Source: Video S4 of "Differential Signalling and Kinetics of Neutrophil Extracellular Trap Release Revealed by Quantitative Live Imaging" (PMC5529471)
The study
The authors isolate neutrophils from human blood, expose them to different stimuli (bacteria, crystals, immune complexes or a chemical activator) and use time-lapse fluorescence imaging to follow each cell's DNA. They want to tell apart cells that only become permeable to dye and cells that release their DNA as neutrophil extracellular traps (NETs).

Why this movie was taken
It shows healthy-donor neutrophils given PMA (25 ng/ml in the methods), a non-physiological activator of protein kinase C widely used in NET studies. Hoechst 33342 (magenta), loaded beforehand, labels the DNA of all cells. Sytox Green (green) cannot cross an intact plasma membrane, so it labels DNA in permeable cells or DNA outside cells. Single field, 10x objective, 37 °C; the large yellow box appears to be an enlargement of the small one. Clock in h:min, 00:00 to 04:00; 25 frames, so probably about 10 min apart. Scale bar 50 µm.

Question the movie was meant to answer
How do the DNA staining and the shape of the stained DNA change over time after PMA, if at all, and do all cells behave alike?

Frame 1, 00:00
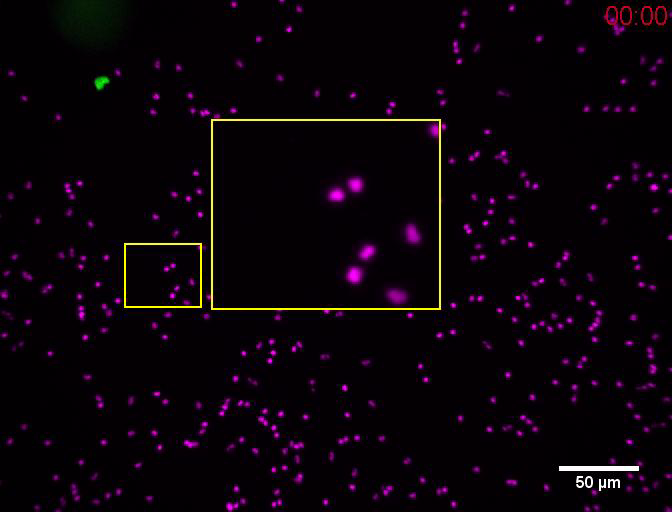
These are human blood neutrophils, short-lived phagocytes that carry granule proteases and an NADPH oxidase, and pack their chromatin tightly into a small lobed nucleus. PMA bypasses surface receptors and directly activates protein kinase C. In other studies this drives an oxidative burst, after which neutrophil elastase and myeloperoxidase help loosen the chromatin. The nuclear envelope breaks down, and over hours the plasma membrane ruptures and releases DNA as a NET. The two dyes test how far each cell gets: Hoechst follows every nucleus, while Sytox Green reports DNA that has lost the protection of an intact membrane. Sytox staining alone does not prove a NET, because a leaky dead cell also stains; spread, enlarged DNA is the stronger sign.

At time zero nearly all cells are still intact, with compact Hoechst-stained nuclei about 4 µm wide that exclude Sytox, including all those in the enlargement. Some nuclei are longer and dimmer, probably because those cells are flattened, polarised or slightly out of focus; in most nuclei the lobes are not resolved here. One irregular, cell-sized Sytox-positive body was already permeable, so it is probably a cell damaged during isolation or a DNA clump rather than a response to PMA. The faint haze near it may be out-of-focus fluorescent material.

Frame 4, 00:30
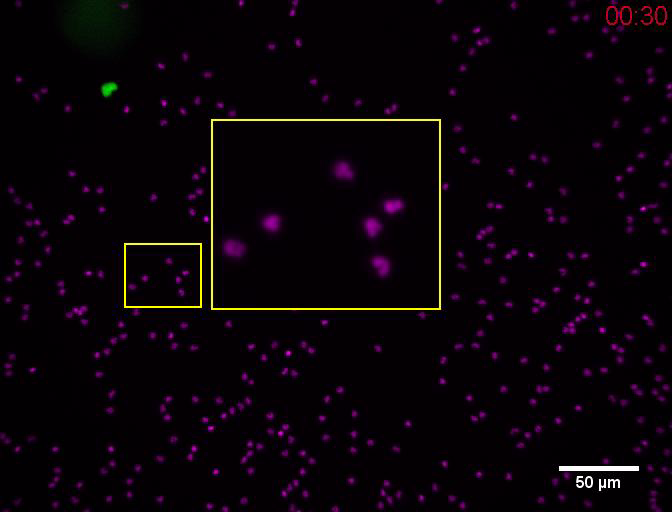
The neutrophils settle onto the surface and then hold still while their membranes stay intact. No further cell has let in Sytox after half an hour, so any PMA signalling under way has not yet breached the plasma membrane. Nuclei change position most in the first 10 minutes, too far to follow individual cells reliably; between 00:20 and 00:30 the typical nucleus shifts less than 1 µm, though a few in the enlargement still move. This fits cells attaching: in other studies, PMA-treated neutrophils adhere and flatten during the first phase, while the nucleus stays lobed (PMC6138659). Simple settling could contribute.

Several nuclei now look notched or two-lobed, as expected if the cells flatten and their lobes lie in the focal plane. Hoechst dims clearly, but nuclear width hardly changes (about 3.7 to 3.9 µm), so this is not yet chromatin swelling. Total Hoechst per nucleus also drops by roughly a tenth, which points to bleaching or dye loss, with flattening or focus lowering the peak further. The one Sytox-positive body is essentially unchanged, supporting damage that preceded the response.

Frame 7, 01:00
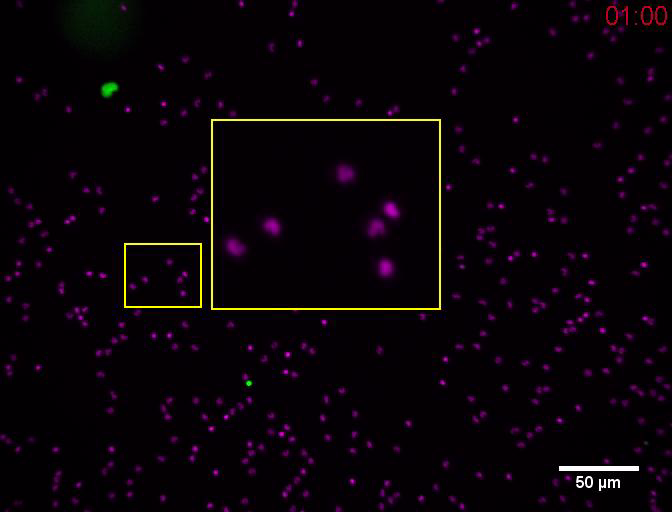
One neutrophil now loses its membrane barrier while almost all others keep theirs, so the cells are beginning to diverge. A small, intact nucleus below the enlargement takes up a trace of Sytox by 00:40, stains brightly by 00:50 and remains bright at 01:00. Its DNA stays round and about the size of neighbouring nuclei, so this is permeabilisation without visible DNA spreading. That fits a dying cell with condensed chromatin better than a NET, although later expansion is still possible. PMA may have triggered it, but one cell could also be spontaneous death. A second, very faint Sytox signal near the opposite edge of the field may be another cell starting to leak.

The enlarged cells still exclude Sytox and barely move, consistent with firm attachment. Some nuclei turn or change outline, and one loses its clear notch. That could be early lobe loss as chromatin loosens, but rotation would look the same, and other nuclei remain indented.

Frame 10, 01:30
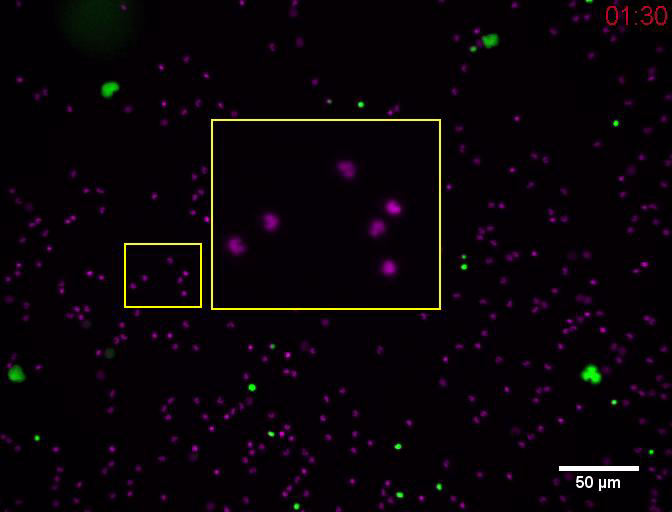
The neutrophils now divide along two visible routes. In the first, the membrane leaks while the DNA stays compact: about twenty small, round nuclei take up Sytox one by one, often as a trace that brightens within 10 minutes. The first leaky cell still has not expanded, and the faint one suspected at 01:00 has now stained, so both look like dying cells without NETs.

In the second, chromatin swells and then the barrier fails. A Sytox-excluding nucleus that still looks compact at 01:10 becomes a large, three-lobed Sytox-bright body by 01:20, so its change was complete within 10 minutes. Two more such bodies appear by 01:30, and both come from nuclei that had already grown broad and dim in Hoechst by 01:10 to 01:20 while excluding Sytox. Chromatin loosening therefore precedes membrane rupture in these cells, probably through granule proteases and histone modification. This fits early NET formation, though the DNA has not dispersed widely. Several other nuclei are also becoming broad and dim with little or no Sytox.

Most cells, including the enlarged group with its indented nuclei, remain intact. The original Sytox-positive body resembles the new swollen ones, so it may have been decondensed DNA too.

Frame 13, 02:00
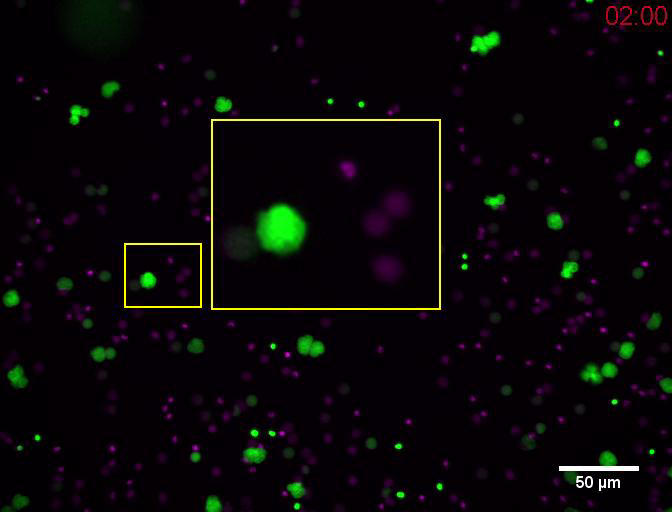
NET-type chromatin swelling now outpaces compact cell death: large Sytox-bright bodies rise from about 4 at 01:30 to 18, while the count of small bright nuclei stays near 20. The enlarged cells, previously intact, reveal the order. One nucleus there loses its notch and rounds up by 01:40, then swells, fades in Hoechst and admits a first trace of Sytox by 01:50, which strengthens by 02:00. Its neighbour goes faster: already swollen with a faint Sytox patch at 01:40, it becomes a bright body about 9 µm wide, roughly twice its original diameter, by 01:50. Three others swell without visible Sytox, one by 01:40 and two by 01:50; only one still looks compact and indented.

Chromatin therefore loosens before the membrane fails, since focus would not selectively blur individual cells. The nuclear envelope has probably opened, letting DNA fill the cell. Many faintly Sytox-positive bodies across the field suggest partial leakage, which in other work comes between nuclear-envelope rupture and NET release (PMC10285529). The bright DNA remains roughly cell-sized rather than dispersed.

Most cells that stained while compact have not expanded, supporting a separate death. The first of them drifts nearly 30 µm between 01:40 and 02:00 yet stays small, so it is probably dead and loosely attached. Many other nuclei remain compact and impermeable, so cells respond on different schedules.

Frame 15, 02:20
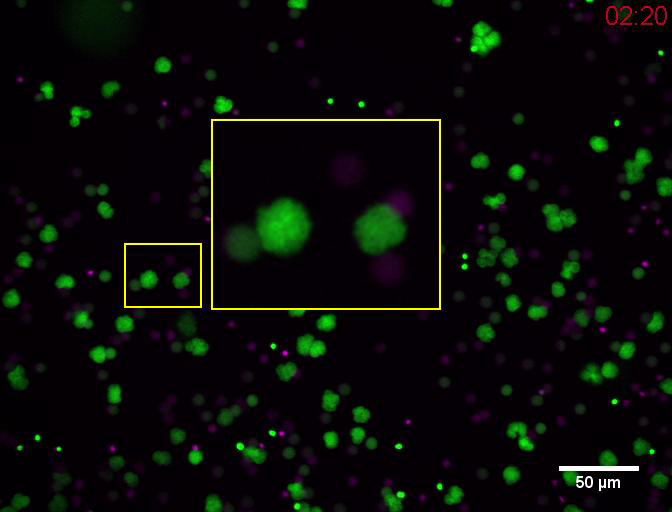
The population now enters NET-type death almost in a wave: large Sytox-bright bodies rise from about 18 at 02:00 to about 50, while compact, Sytox-excluding nuclei grow scarce. The enlarged cells repeat the earlier order. One member of the right-hand pair spreads and dims further in Hoechst by 02:10, still excluding Sytox, then stains brightly by 02:20 as a body about 10 µm wide. The last compact nucleus swells and dims only between 02:10 and 02:20. Bleaching cannot explain this, since scattered small nuclei stay bright.

Abrupt staining after swelling suggests that the membrane ruptures late, probably once decondensing chromatin presses outward on a weakened cytoskeleton and membrane, as measured directly in other PMA work (PMC6138659). The first bright body widens from about 9 to 11 µm and dims, as expected if its DNA spreads. It has no long strands.

A second kind of membrane failure is slow. The weakly stained cell beside that body brightens steadily, about doubling its Sytox since 02:00, yet stays smooth and round at 7.5 µm. Some faint cells elsewhere brighten abruptly while others only creep upward, so partial leakage does not always lead at once to rupture. Most small Sytox-bright nuclei remain unexpanded.

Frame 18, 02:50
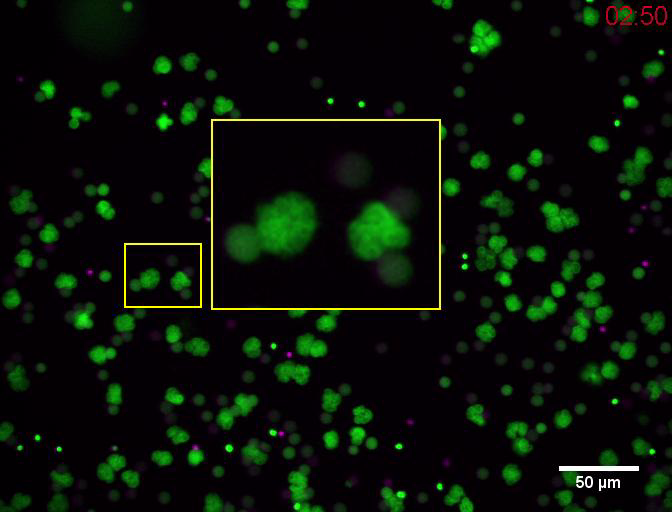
The wave continues, with large Sytox-bright bodies rising from about 50 to nearly 80, but the enlarged cells now show mostly slow membrane failure. Three swollen nuclei that still excluded Sytox at 02:20 take it up weakly and at slightly different times: the lower one by 02:30, the upper one as a bare trace at 02:30 that is clear by 02:40, and the one beside the right bright body by 02:40. They stay smooth, round and about 7 to 8 µm wide, so these membranes probably leak slowly while the cell still confines its DNA. Their Hoechst fading need not mean DNA loss, as it began with swelling, before Sytox entered, and Sytox can later displace or quench it. The weakly stained cell beside the left bright body keeps brightening at a steady rate without expanding.

Elsewhere, some swollen cells still go from little Sytox to large bright bodies within 10 minutes, as expected from sudden rupture. In the enlargement, the right bright body bulges into a cloverleaf, perhaps DNA pushing out where the cortex gave way. The left one widens to about 12 µm and dims, but its summed Sytox barely changes, so the same DNA is probably spreading over a larger area.

One diffuse body elsewhere fades almost away, through DNA dispersal or focus. Compact Sytox-bright nuclei remain unexpanded, and few Hoechst-bright nuclei still exclude Sytox.

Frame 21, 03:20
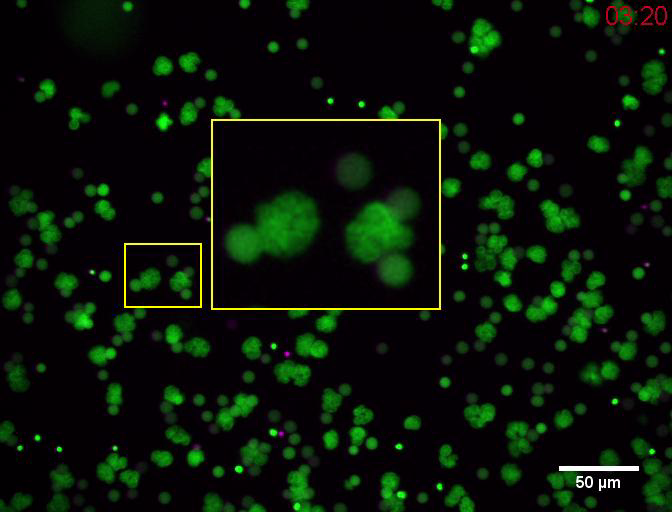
The wave of rupture is nearing its end: the number of large bright bodies levels off near 80, few Hoechst-bright, Sytox-excluding nuclei remain, and the main change is slow leakers brightening across the field. The late responders still diverge. Below the enlargement, one nucleus broadens and dims in Hoechst from 02:50 to 03:10 while excluding Sytox, then becomes a large bright body by 03:20, so its chromatin loosened gradually and only the rupture was abrupt. Nearer the lower edge, a swollen cell stains first in a small bulge at one side at 02:50; by 03:00 the bulge and the round cell beside it both stain weakly, and they brighten through 03:20 without spreading. Probably some DNA was pushed through a local opening while the rest stayed confined. Left of the enlarged group, another nucleus takes up Sytox progressively but stays tiny, so death without DNA spreading continues too.

In the enlargement, the three slow leakers and the cell beside the left bright body keep brightening with almost no growth. This supports gradual dye entry through a limited leak, although chromatin becoming more accessible could contribute. The cloverleaf's lobes merge into a broader, mottled body about 12 µm wide, probably because its DNA keeps relaxing after rupture. Such bodies stay in place without visible long strands, so the DNA probably remains entangled and attached near its cell.

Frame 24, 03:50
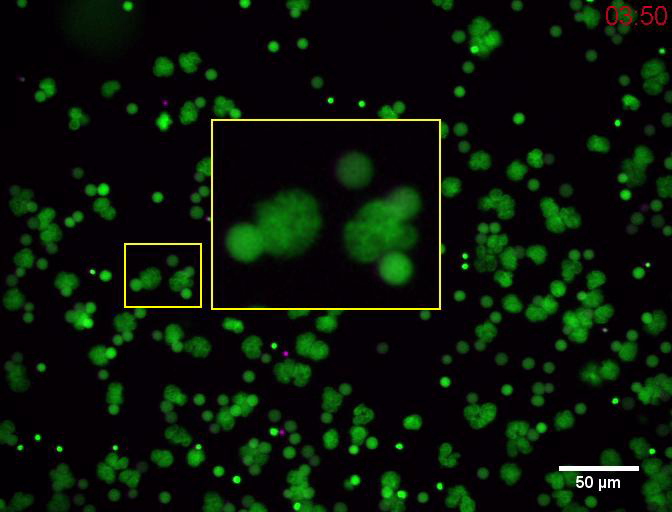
The response has almost run out of intact cells, and the last few still take different routes. Just below the enlargement, a nucleus already broad and dim in Hoechst excludes Sytox at 03:20, stains faintly at 03:30 and becomes a bright, lobed body by 03:40. Here a weak leak was a short step before rupture. Toward the right of the field, a smooth cell that had leaked weakly without growing through 03:30 abruptly becomes a large bright body by 03:40, so a prolonged leak can also end in rupture. Meanwhile, a nucleus at the far right and another in the lower left take up Sytox over 10 to 20 minutes while staying tiny, so compact death also continues. Only a few small Hoechst-bright nuclei still exclude the dye.

In the enlargement, the smooth, round leakers keep brightening without growing, so for them leakage has not yet led to visible DNA expansion, probably because a persisting membrane or cortex still holds it. The two large bodies dim and widen a little further, to about 13 µm, while the summed Sytox of each stays roughly constant. Their DNA is therefore probably still relaxing, and bleaching need not explain the dimming. No long strands appear.

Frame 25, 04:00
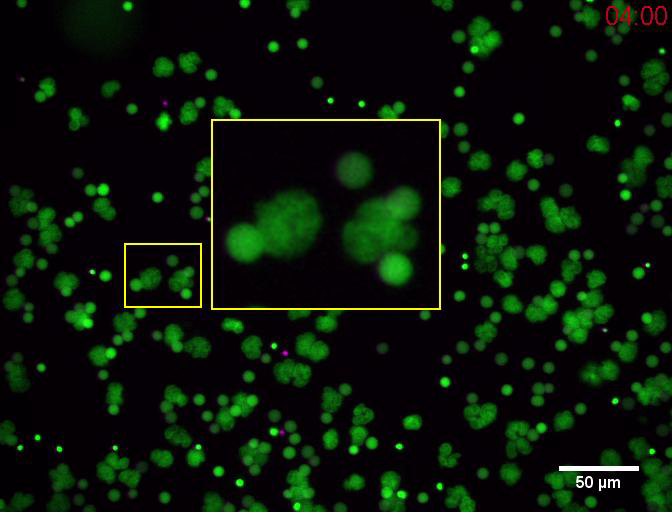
The neutrophils have almost all lost their membrane barrier, so new ruptures have become rare, but slow leakage has not stopped. Near the lower edge of the field, a smooth, round cell with a side bulge, which had been leaking without growing, widens into a broad bright body between 03:50 and 04:00. Its membrane or cortex probably gave way at last. A slow leaker's confinement can therefore be a delay before rupture, not always an end state. Only a few tiny Hoechst-bright nuclei still exclude Sytox; they may be condensed, dying cells or resistant ones.

In the enlargement, the round leakers hold their size but brighten by another 5 to 10% in these 10 minutes, so dye is still entering and their loosened DNA remains confined. The two large bodies stay about 13 to 14 µm wide and dim slightly, consistent with relaxing chromatin, though slight defocus could contribute.

Three forms of DNA are present together: swollen, ruptured NET-type bodies, smooth leaky cells with confined DNA, and small condensed nuclei. Sytox staining alone would merge them. Even the expanded DNA stays near its cell, so wide dispersal is not shown here.

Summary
Neutrophils keep their DNA packed in lobed nuclei. PMA activates protein kinase C directly; in other studies this drives an oxidative burst and protease-assisted chromatin loosening. Here, nearly all cells excluded Sytox at 00:00. They shifted position early, then held still, consistent with adhesion, and by 01:00 almost all still excluded the dye while one or two leaked. Around 01:10–01:30, the first chromatin swelled and about twenty small, compact nuclei stained. In the enlargement, nuclei rounded, swelled and dimmed in Hoechst from 01:40 to 02:20, mostly before clear Sytox entry, so chromatin loosened before the membrane fully failed. This order and timing resemble other PMA work, where swelling starts near 1 h and rupture follows near 2 h (PMC6138659). From about 01:50 to 02:50 a wave of cells became large, lobed Sytox-bright bodies, often within 10 minutes, probably through membrane rupture. Other swollen cells stayed smooth and round and were still admitting dye at 04:00, though a few ruptured late. A third group stained while tiny and mostly never expanded. Ruptures had become rare by 03:20; slow leakage never levelled off.

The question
DNA staining changes from almost entirely Hoechst-only (00:00, 01:00) to largely Sytox-positive (03:20, 04:00), and its shape changes from small and indented to swollen, often lobed. Cells do not behave alike: 02:20 shows large bright bodies, weakly stained round bodies, tiny bright nuclei and Sytox-excluding nuclei together. The movie answers the question clearly for timing, shape and diversity. It answers only partly which cells made NETs. In the authors' companion S. aureus movie (Video S1), a large irregular body like the lobed ones here is labelled a NET, and a smooth round one a Sytox-positive neutrophil. Yet here neither NET proteins nor the membrane is labelled and no long strands appear. Without an untreated control, not every death can be attributed to PMA.

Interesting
First, smooth leakers stay at 7–8 µm and brighten for an hour or more without growing, yet a few burst late, at 03:40 and 04:00. They may be delayed NET formation, with loosened DNA held by a persisting membrane or cortex. However, toxin-killed neutrophils in the companion movie (Video S3) become similar smooth, round bodies, so swelling alone does not prove a NET programme. The pattern is clear, the cause uncertain; membrane and actin labels, plus dyes of graded size, could test it.

Second, the two large enlarged bodies keep spreading after rupture, to about 13 µm, while dimming. Each body's summed Sytox stays roughly constant as its area grows by about half or more, so the same DNA is probably relaxing rather than being lost or bleached. Confidence is moderate, from two bodies in compressed images; DNase or cross-linking after rupture could test what holds the DNA together.

Third, tiny Sytox-bright nuclei appear throughout the response and mostly stay under 4 µm; one drifts about 60 µm, so it is loosely attached. They may be cells already committed to apoptosis, then turning leaky. Separate behaviour is fairly certain, the mechanism is not. Annexin V and caspase reporters, caspase or NADPH oxidase inhibitors, and an untreated control could distinguish the causes.

